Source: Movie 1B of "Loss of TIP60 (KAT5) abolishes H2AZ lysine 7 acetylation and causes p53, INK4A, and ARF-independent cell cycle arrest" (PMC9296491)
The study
The authors delete the TIP60 gene in human and mouse cells, using inducible cre or inducible CRISPR/Cas9, and test its role in cell proliferation, cell survival, histone acetylation and gene expression.

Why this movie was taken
It is one of three (1A untreated, 1B freshly treated, 1C treated for 3 days beforehand) used to follow individual cells. Human osteosarcoma U2OS cells carry Cas9 and a guide RNA against TIP60 that doxycycline switches on; here doxycycline was freshly added. Not every cell need be edited. Brightfield (grey) is overlaid with GFP (green), which marks the guide RNA construct; it does not report TIP60, and the paper does not say whether GFP itself depends on doxycycline. Single panel, IncuCyte S3, ×10 objective, field 1.75 × 1.29 mm, scale bar 400 µm. The printed clock runs from 0 to 2 d 12 h over 31 frames, about 2 h apart.

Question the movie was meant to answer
How do the cells behave, in division, number and shape, over the days after TIP60 deletion is induced?

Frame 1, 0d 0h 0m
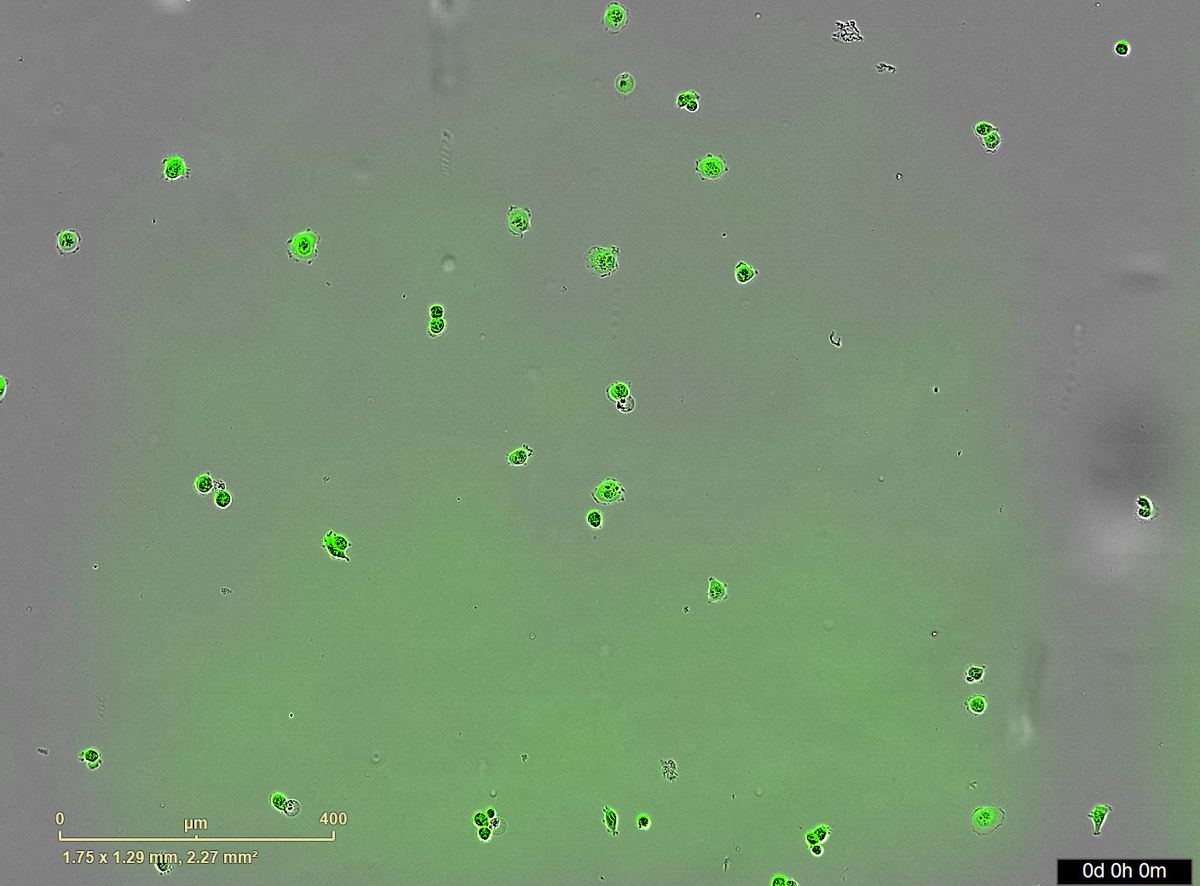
These are U2OS osteosarcoma cells, an adherent line that normally spreads flat, crawls, and rounds up briefly to divide about once a day. Inside them, TIP60 is the catalytic acetyltransferase of a large chromatin complex; work in other systems links it to acetylation of H4, H2A and H2A.Z, to transcription and to DNA repair. Doxycycline has just switched on the guide RNA, so Cas9 can begin cutting the TIP60 gene. Loss of function should lag behind: both alleles must be disrupted, existing mRNA and protein must decay or be diluted, and acetyl marks must turn over. Cells in which repair preserves the reading frame may keep working TIP60.

For now the population is probably still close to its starting state. About 45 cells lie far apart, singly or in small clusters, many of them round and compact, while others have begun to flatten with ruffled, spiky margins and a few are already angular. This looks like recent plating, with adhesions still forming, so the roundness need not mean mitosis or death. Touching pairs could be sister cells or clumps from seeding. Nearly all cells already carry GFP, so the construct is widespread, but this says nothing about who has lost TIP60. A few pale, granular bodies beside them are probably dead cells.

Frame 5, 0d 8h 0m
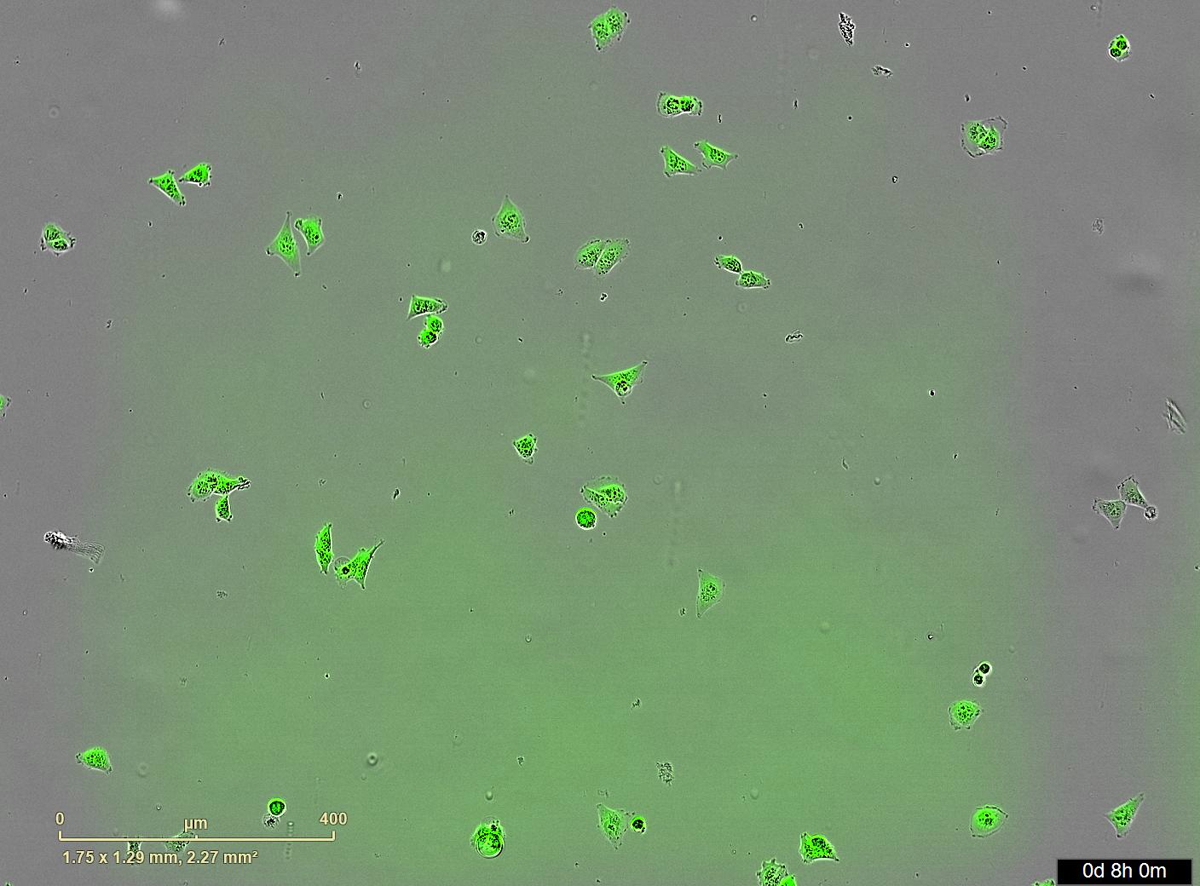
The cells have completed attachment and are cycling. Over the first few hours most round, ruffled cells extend protrusions and flatten into angular, crawling shapes. That supports the earlier reading of recent plating: adhesions formed and actin-driven spreading followed.

Several cells then divide. Below the top centre, one broad flat cell gives way between 4 and 6 h to two compact cells, which by 8 h have spread side by side like daughters. Single cells elsewhere also become pairs, and the round partner in one doublet splits into two small, still-rounded cells. Some other pairs, however, may be seeded clumps crawling apart.

Spindle assembly, cytokinesis and re-adhesion therefore still work in these cells, probably on TIP60 protein and acetyl marks made before induction; some may also be unedited. A few cells stay round, and two small dark bodies at the lower right could be new daughters or a dying cell. Widespread death is not evident, and GFP persists in most cells.

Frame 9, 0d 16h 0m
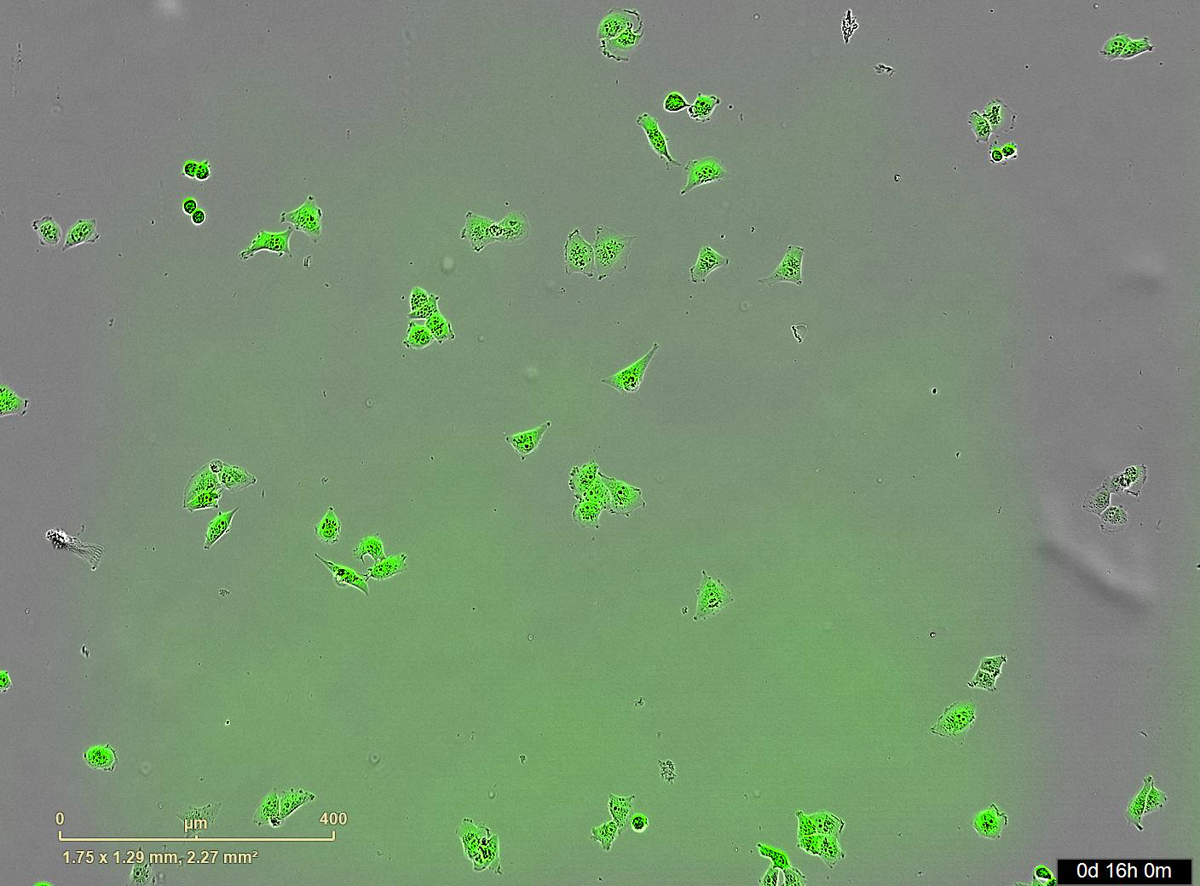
The cells are still proliferating, and the number of attached cells rises clearly. Beside the central flat cell, the round cell has become spread daughters by 10 h, and the group is now a patch of about four. The two small dark bodies at the lower right also flatten into a pair, so they were new daughters rather than a dying cell.

In the upper-left pair, both cells are flat at 14 h and both are tight, rounded doublets by 16 h. They are probably sisters that inherited similar cell-cycle timing. At the upper right, one neighbour rounds up by 14 h, and by 16 h there is a flat pair next to a rounded doublet, suggesting both cells divided in close succession.

Mitosis and re-adhesion therefore still work 16 h after induction, as expected if TIP60 protein or its acetyl marks persist, or if editing is incomplete. One cell at the bottom stays round for the whole 8 h, too long for a normal mitosis; it may be arrested, poorly attached or dying. There is no widespread death.

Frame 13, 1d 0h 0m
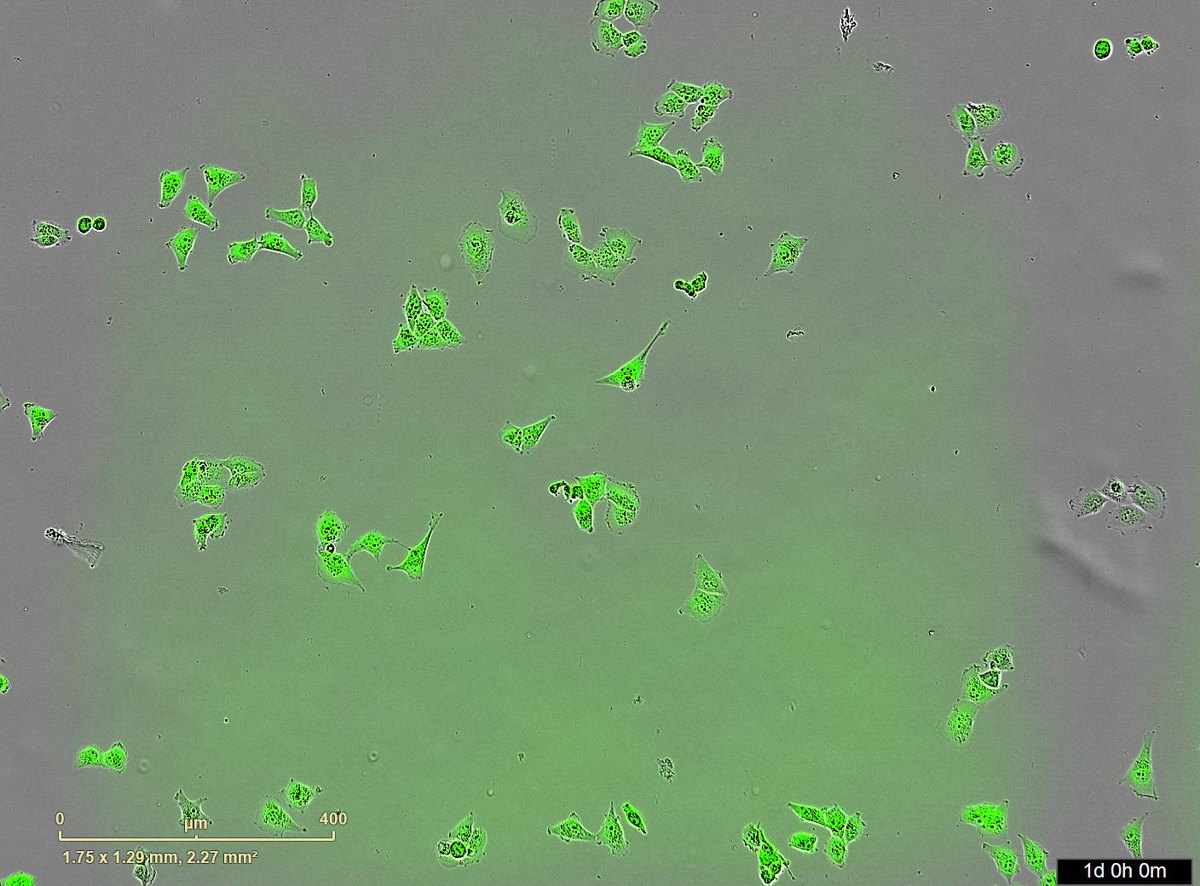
Division dominates one day after induction, and cell number rises by nearly half over these 8 h. The flat triangular cell left of centre rounds by 20 h and is a spread pair by 22 h, so rounding, cytokinesis and re-adhesion still fit within a few hours. The upper-left doublets give four flat cells by 18 h. Of their two neighbours, the lower one is round at 22 h and an ordinary pair by 24 h, but the upper one pulls into three joined arms at 22 h and leaves three cells by 24 h. That is a three-way (tripolar) division, which other work ties to extra centrosomes in tetraploid and p53-defective cells (PMC3208627), so TIP60 loss need not be involved. At the upper right, one cell of a pair is round at 24 h and the other a doublet, again as expected of sisters in step.

Cycling probably still runs on leftover TIP60, though each division dilutes it; unedited cells may also contribute. The persistently round bottom cell has no round counterpart now, only an extra spread cell, so it probably re-attached rather than died. New dark, lobed clusters at the central patch and right of centre could be late mitoses or blebbing, dying cells.

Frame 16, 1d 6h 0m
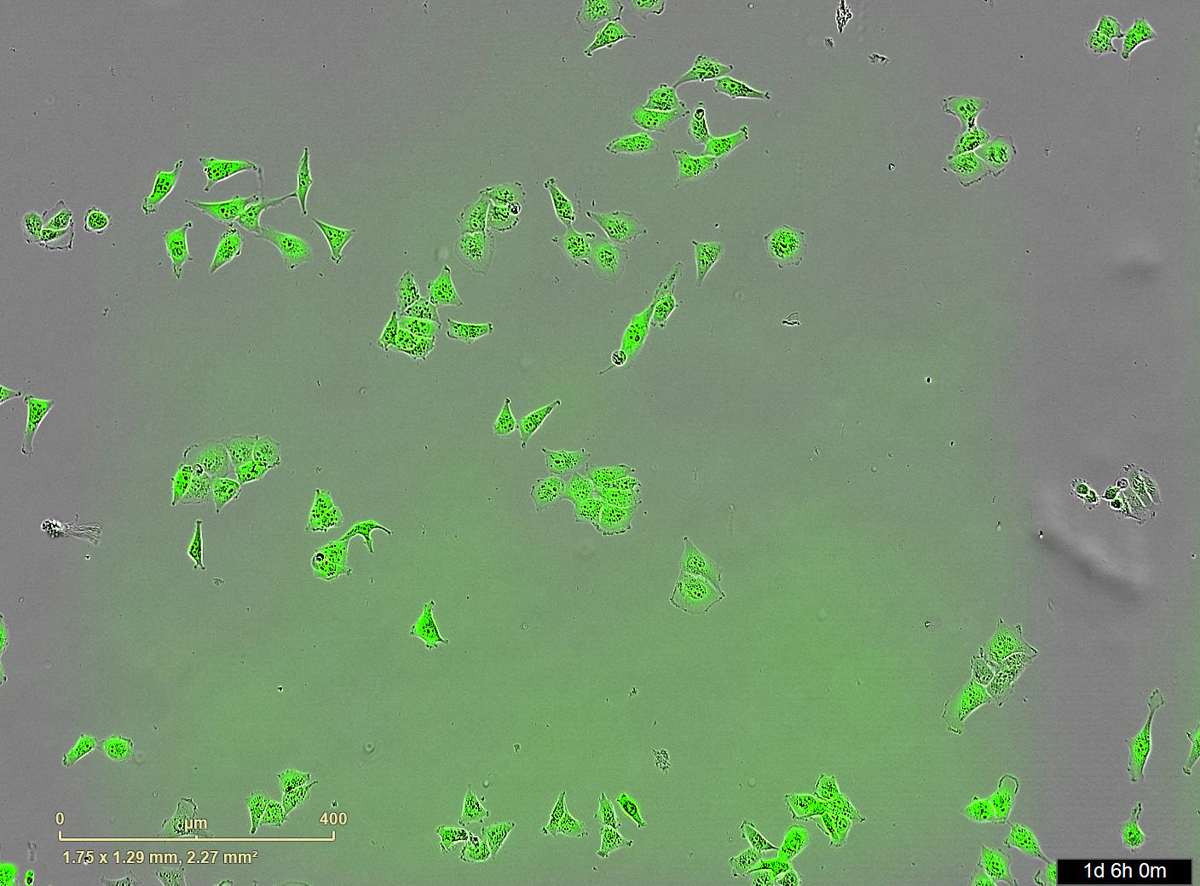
The cells are still completing mitosis 30 h after induction, and number keeps rising. Both dark, lobed clusters left uncertain at 24 h spread into flat cells by 26 h, so they were late divisions rather than dying cells. Of the two broad neighbours above centre, one becomes a flat pair with a straight shared border by 28 h; the other is round then and divided by 30 h, despite a granular body stuck to it. At lower left, one cell rounds at 26 h and its neighbour is a doublet at 28 h; both groups have re-spread by 30 h.

Cytokinesis and re-adhesion therefore show no obvious defect yet. Residual TIP60 or unedited cells could explain this, and GFP cannot separate them. Some pairs, such as the flat one below and right of centre, did not divide, which is still within a normal cycle. Granular, GFP-poor bodies clinging to a few live cells are probably dead remnants. New small round bodies in the right-hand group could be mitoses or blebs.

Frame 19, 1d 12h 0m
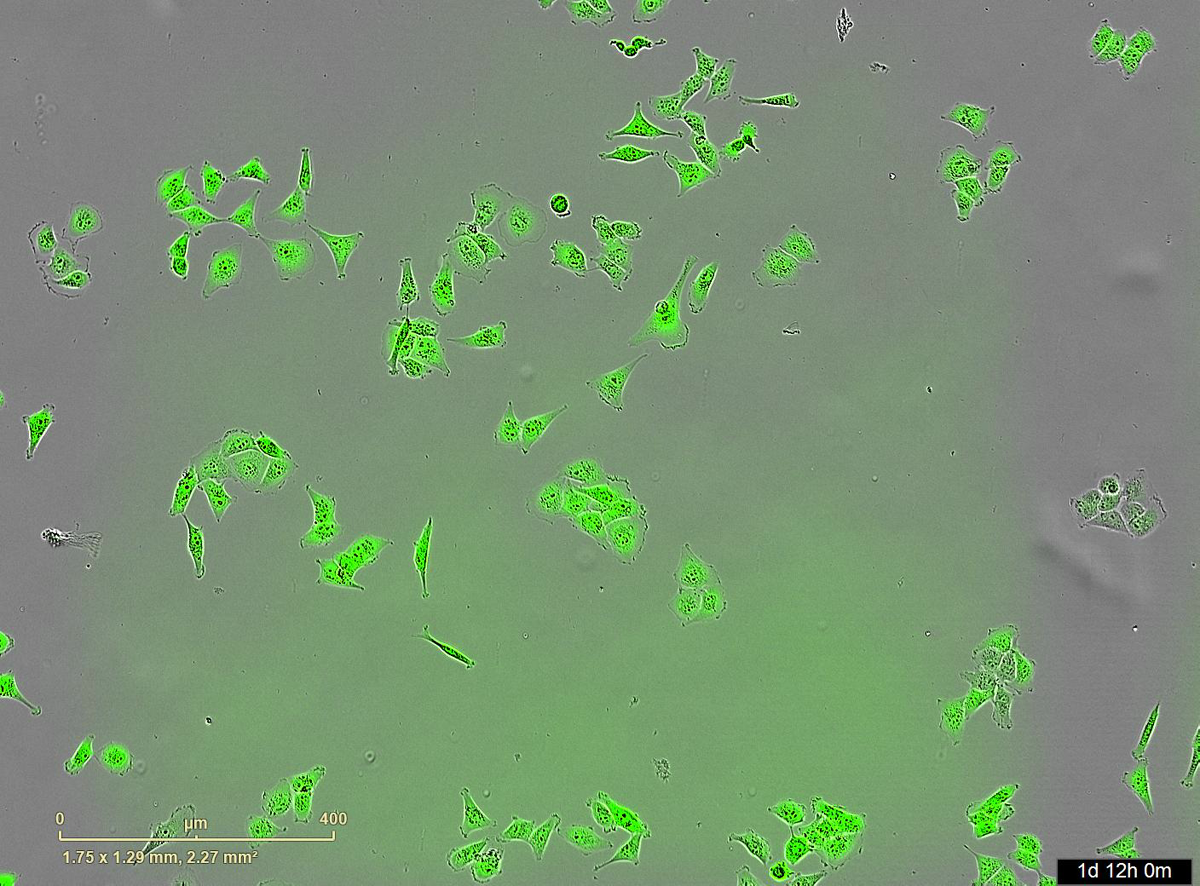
The population is still cycling 36 h after induction, and cell number rises again. The isolated angular cell below and left of centre becomes a dark, lobed body at 32 h, two linked daughters at 34 h and two separate spindle-shaped cells by 36 h. In the upper-left group, a round cell at 34 h has a line across its middle, probably chromosomes aligned edge-on at metaphase; a spread pair lies there by 36 h, so anaphase was not blocked. The small round bodies in the right-hand group flatten by 32 h, which favours mitosis over blebbing.

In the flat pair below and right of centre, the lower cell has now divided, so it was slow rather than arrested. Its partner, the narrow pair at centre and the lower-left pair still have not divided. Such uneven timing could be ordinary variation or early TIP60 loss in some cells; GFP cannot tell. A granular remnant moves from one cell's tail over its body, perhaps being engulfed or simply carried along. Widespread death is still absent.

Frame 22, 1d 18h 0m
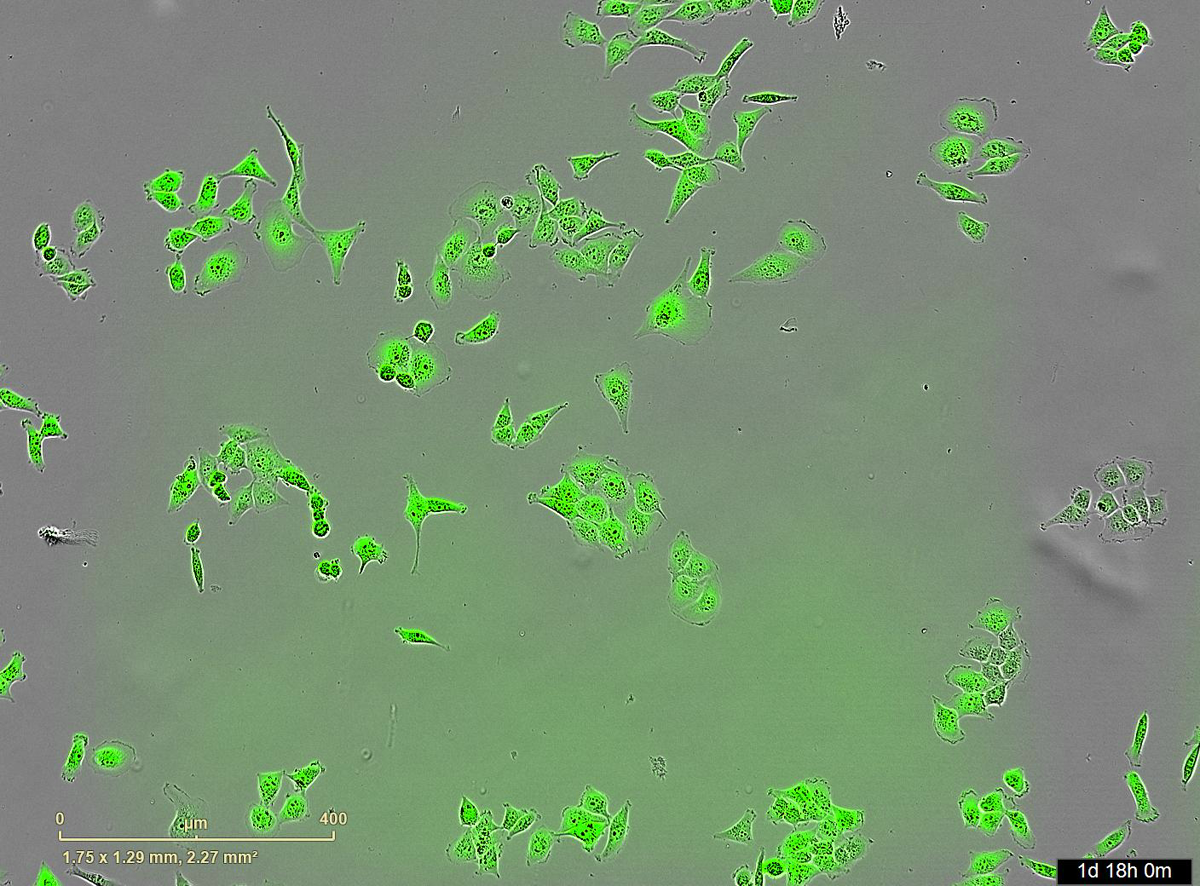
Most cells are still dividing 42 h after induction, and number keeps rising. The lone round cell above centre is a spread pair by 38 h; a spindle-shaped cell to its lower left becomes a doublet at 38 h and two flat cells by 40 h. The laggards are dividing too. In the narrow central pair the right cell is two by 40 h and the left by 42 h, making four, and the undivided partner in the flat pair below and right of centre has also split by 40 h. The lower-left pair has become a chain of rounded cells, so both sisters probably entered mitosis together. Their delay was therefore not a permanent arrest.

Two small round cells on the patch left of centre behave differently. They appear at 38 h and are still round at 42 h, whereas most daughters re-spread within about 2 h. They may be struggling to re-attach, be perched on neighbours, or be failing early; TIP60 loss is possible but unproven. A few cells also look broad and very flat, though crowding is low and U2OS vary. Widespread death remains absent.

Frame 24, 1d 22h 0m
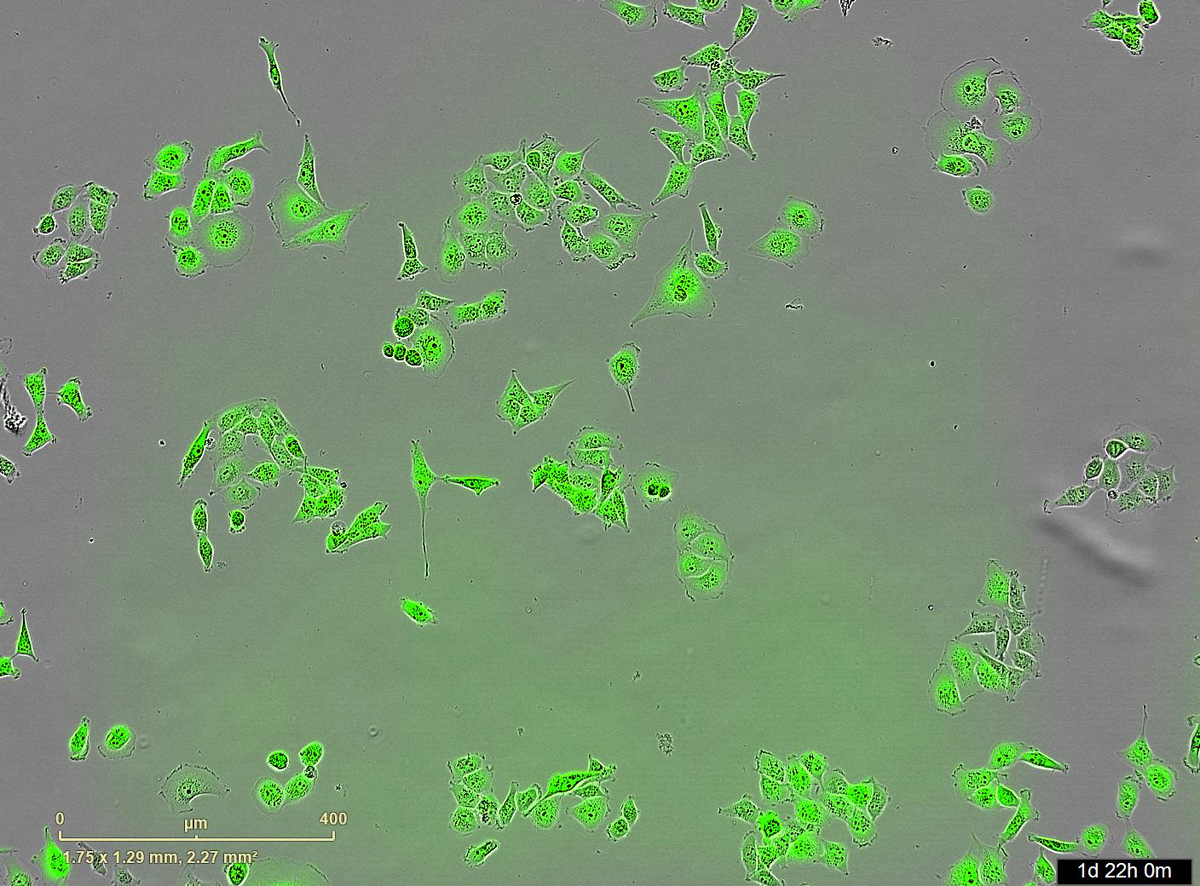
Most of the population is still completing division at 46 h, so TIP60 loss, where it has occurred, has not stopped cycling overall. The lower-left chain of rounded sisters re-spreads by 44 h. The round cell between the central groups becomes two flat cells. Beside the very large triangular cell, a neighbour is a doublet at 44 h and a separated pair by 46 h. Dark doublets in the upper-central patch also flatten within 2 h.

The small round cells noted at 42 h remain an exception. They have been round for about 8 h, and now three sit in a row; the third could come from a division or have been hidden. They attach poorly or are failing, but they do not visibly fragment. One broad cell beside them has rounded, probably for mitosis.

A second minority grows without dividing. The triangular cell, which carries a granular remnant, has stayed single since 0 h, too early for lost TIP60 to be the likely first cause. At upper right, the two broadest, thinnest cells are apparently sisters born at 16 h; neither has divided since, although their close kin divided at 34–36 h. Lost TIP60, ordinary variation or simply room to spread could all contribute; GFP cannot identify them as edited.

